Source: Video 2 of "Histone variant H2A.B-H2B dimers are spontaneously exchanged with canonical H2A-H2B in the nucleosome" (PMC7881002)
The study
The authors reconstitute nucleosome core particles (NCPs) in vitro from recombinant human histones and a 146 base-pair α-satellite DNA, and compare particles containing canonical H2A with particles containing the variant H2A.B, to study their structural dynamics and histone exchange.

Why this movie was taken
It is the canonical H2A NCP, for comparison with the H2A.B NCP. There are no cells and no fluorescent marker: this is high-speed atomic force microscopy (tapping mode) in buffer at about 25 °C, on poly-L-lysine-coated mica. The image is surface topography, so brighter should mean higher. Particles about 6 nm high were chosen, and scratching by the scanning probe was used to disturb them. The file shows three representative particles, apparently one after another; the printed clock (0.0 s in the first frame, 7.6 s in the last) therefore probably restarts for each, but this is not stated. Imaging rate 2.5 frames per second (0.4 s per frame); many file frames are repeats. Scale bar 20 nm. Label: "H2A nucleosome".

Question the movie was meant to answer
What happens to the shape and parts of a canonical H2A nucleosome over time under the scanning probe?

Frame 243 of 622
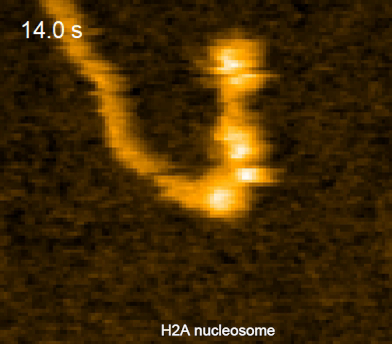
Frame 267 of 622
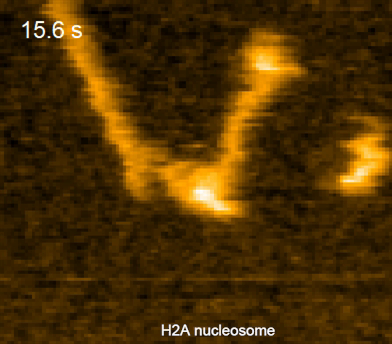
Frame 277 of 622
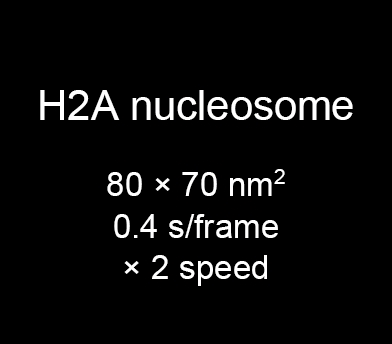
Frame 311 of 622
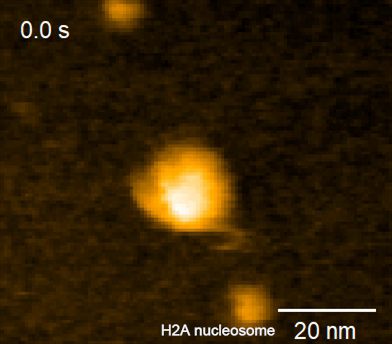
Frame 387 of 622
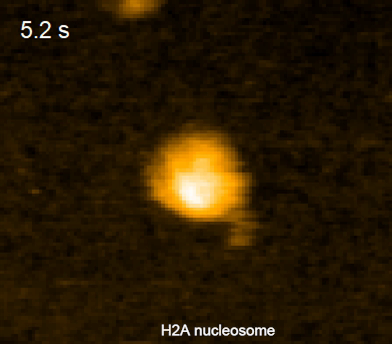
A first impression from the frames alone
Histone-like mounds repeatedly occupy DNA ends, often shortly before release. Seen: mounds appear at strand ends in all three particles. Those at the second particle's curled end (6.0 to 6.4 s), the third's long-arm end (gone by 3.6 s) and its hooked end (7.2 to 7.6 s) are then found off the DNA. Inference: subcomplexes may leave by sliding along the strand and escaping at its end rather than lifting off mid-strand, or the flexible end may fold onto them and hold them briefly. On only 146 bp, an end lies close to any position, so chance must be excluded. The curled ends suggest the end geometry is itself attractive.

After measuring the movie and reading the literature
Loosened histones often sit at DNA ends
After the scanning probe breaks open three nucleosomes, histone lumps sit at or near a DNA end in 9 or 10 of 18 stays, somewhat more than the roughly 7 expected by chance, but whether they escape through the ends is not shown.

Do histone pieces from a broken nucleosome leave by way of the DNA ends? Two decisive tests, longer or blocked DNA and scans fast enough to follow one lump, cannot be run on these files. The cause of any end occupancy is therefore untested.

The lumps are real. All three opened particles show compact bright lumps on thin DNA, several at strand ends. Attached lumps read 514-659 display units against 177-363 at bare ends, so coiled DNA alone is unlikely, although display intensity is not calibrated height.

An excess at ends is suggestive, not established. Counting each stay once, 9 of 18 lie within 6 nm of an end at first sight (p=0.19-0.32) and 10 of 18 at last sight (p=0.07-0.16 for the fraction, 0.009-0.031 for the median). Dropping poorly traced scans gives 9 of 14 (p=0.031-0.044 for the fraction). Chance outside the core already gives 36-45%, several cuts were tried without correction, and the strands were traced by hand.

Release is mostly but not only at ends. Of six placeable releases after opening, three fit an end, two probably do, and one fits mid-strand better. The first particle's tip lump is still attached at its last scan.

How lumps leave is mixed. In one clear end release the lump shifted 1.3 nm while the strand moved off, leaving a 6.7-8.5 nm gap. That is not a lump sliding off. One lump free at 3.6 s is back beside an arm at 4.0 s; a second apparent return is weaker because the arm was not visible beforehand. In the other direction, the second particle's core lump is at the bend at 8.4 s, at an end at 9.2 s and off the DNA by 10.0 s, as sliding would look.

One of three chimera particles shows reversible contact directly: a lump stays near one spot while an arm joins and leaves it, joined in 12-24 of 45 scans depending on threshold, with 9 switches among 33 threshold-independent scans. Contacts fall near the end and mid-arm. This shows that contact without sliding can make the picture, in a different protein. The H2A.B movie was too crowded to test.

The paper reports rapid release and arrows the 6.0-6.4 s event in Fig. 4b, with no discussion of ends found. Nearest is PMC10823521, which already reports dimers moving away along arms and reattaching from the surface. What is left is an end count in three particles: worth a larger test, not a finding yet.

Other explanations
1. True preference for ends, by end geometry or fold-over (about 30%). For: last-scan and well-traced counts; many end mounds lie within 3 nm of the tip, farther out than native dimer sites (inference); P1 tip mound at 14.0, 14.8, 15.6 and 16.0 s. Against: first-scan count 9 of 18, p=0.19-0.32; the several analyses are uncorrected; curled ends may result from contact. Missing test: longer DNA or blocked ends.

2. Sliding along the strand and escape at the end (about 15%). For: P2 8.4-10.0 s; arm sliding reported elsewhere (PMC10823521). Against: no stepwise approach resolved; stationary lump in one of three clear end releases; 1 of 6 releases fits mid-strand. Missing test: faster scans with lump identity.

3. Coiled or crossing DNA (under 5%). Against: bare ends, including the P2 hook at 10.4 s, never reach mound intensity.

4. Probe dragging. Probably contributes: scratching caused the opening and free lumps show line tearing. Cannot be separated without changing force or scan direction.

5. Neighbouring material: free lumps enter the field and P1's left arm joins a neighbouring DNA, so some mounds may not be from the same particle.

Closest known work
Nearest: PMC10823521 (opened, passages), HS-AFM of nucleosome and chromatosome disassembly on mica. Same: a dimer leaves the core and diffuses away over a DNA arm or is ejected directly; occasionally it rests on the surface and reattaches; tetramers diffuse on the DNA. Different: longer DNA (arms about 116 nm summed), 601 sequence, and no count of occupancy at extreme ends in the passages read. Left as new: only that count on 146 bp DNA, suggestive and in three particles.

PMC10511241 (opened, passages): mobility of whole CENP-A nucleosomes; no release at ends.

PMC7881002 (source, opened): release and dwell times, no end analysis.

PMC9496766 (not opened; listing only): H2A-H2B dimers lock the flanking DNA.

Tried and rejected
My first version rested on the first-scan count alone (p=0.19-0.32) and called the end excess absent; rerunning with last, middle and well-traced scans showed this was too strong, so it is withdrawn. The fixed "19 of 45, 18 switches" chimera score is replaced by a range because it moves with threshold. Coiled DNA: rejected by the intensity gap. P1 14.0-14.4 s as release of the tip lump: disfavoured by displacement, not excluded. Video 3 particle 2's neighbouring DNA with a lump near its visible end: not counted, strand leaves the field. Chimera scans before 9.6 s: always scored joined, tip detection failed, not used.

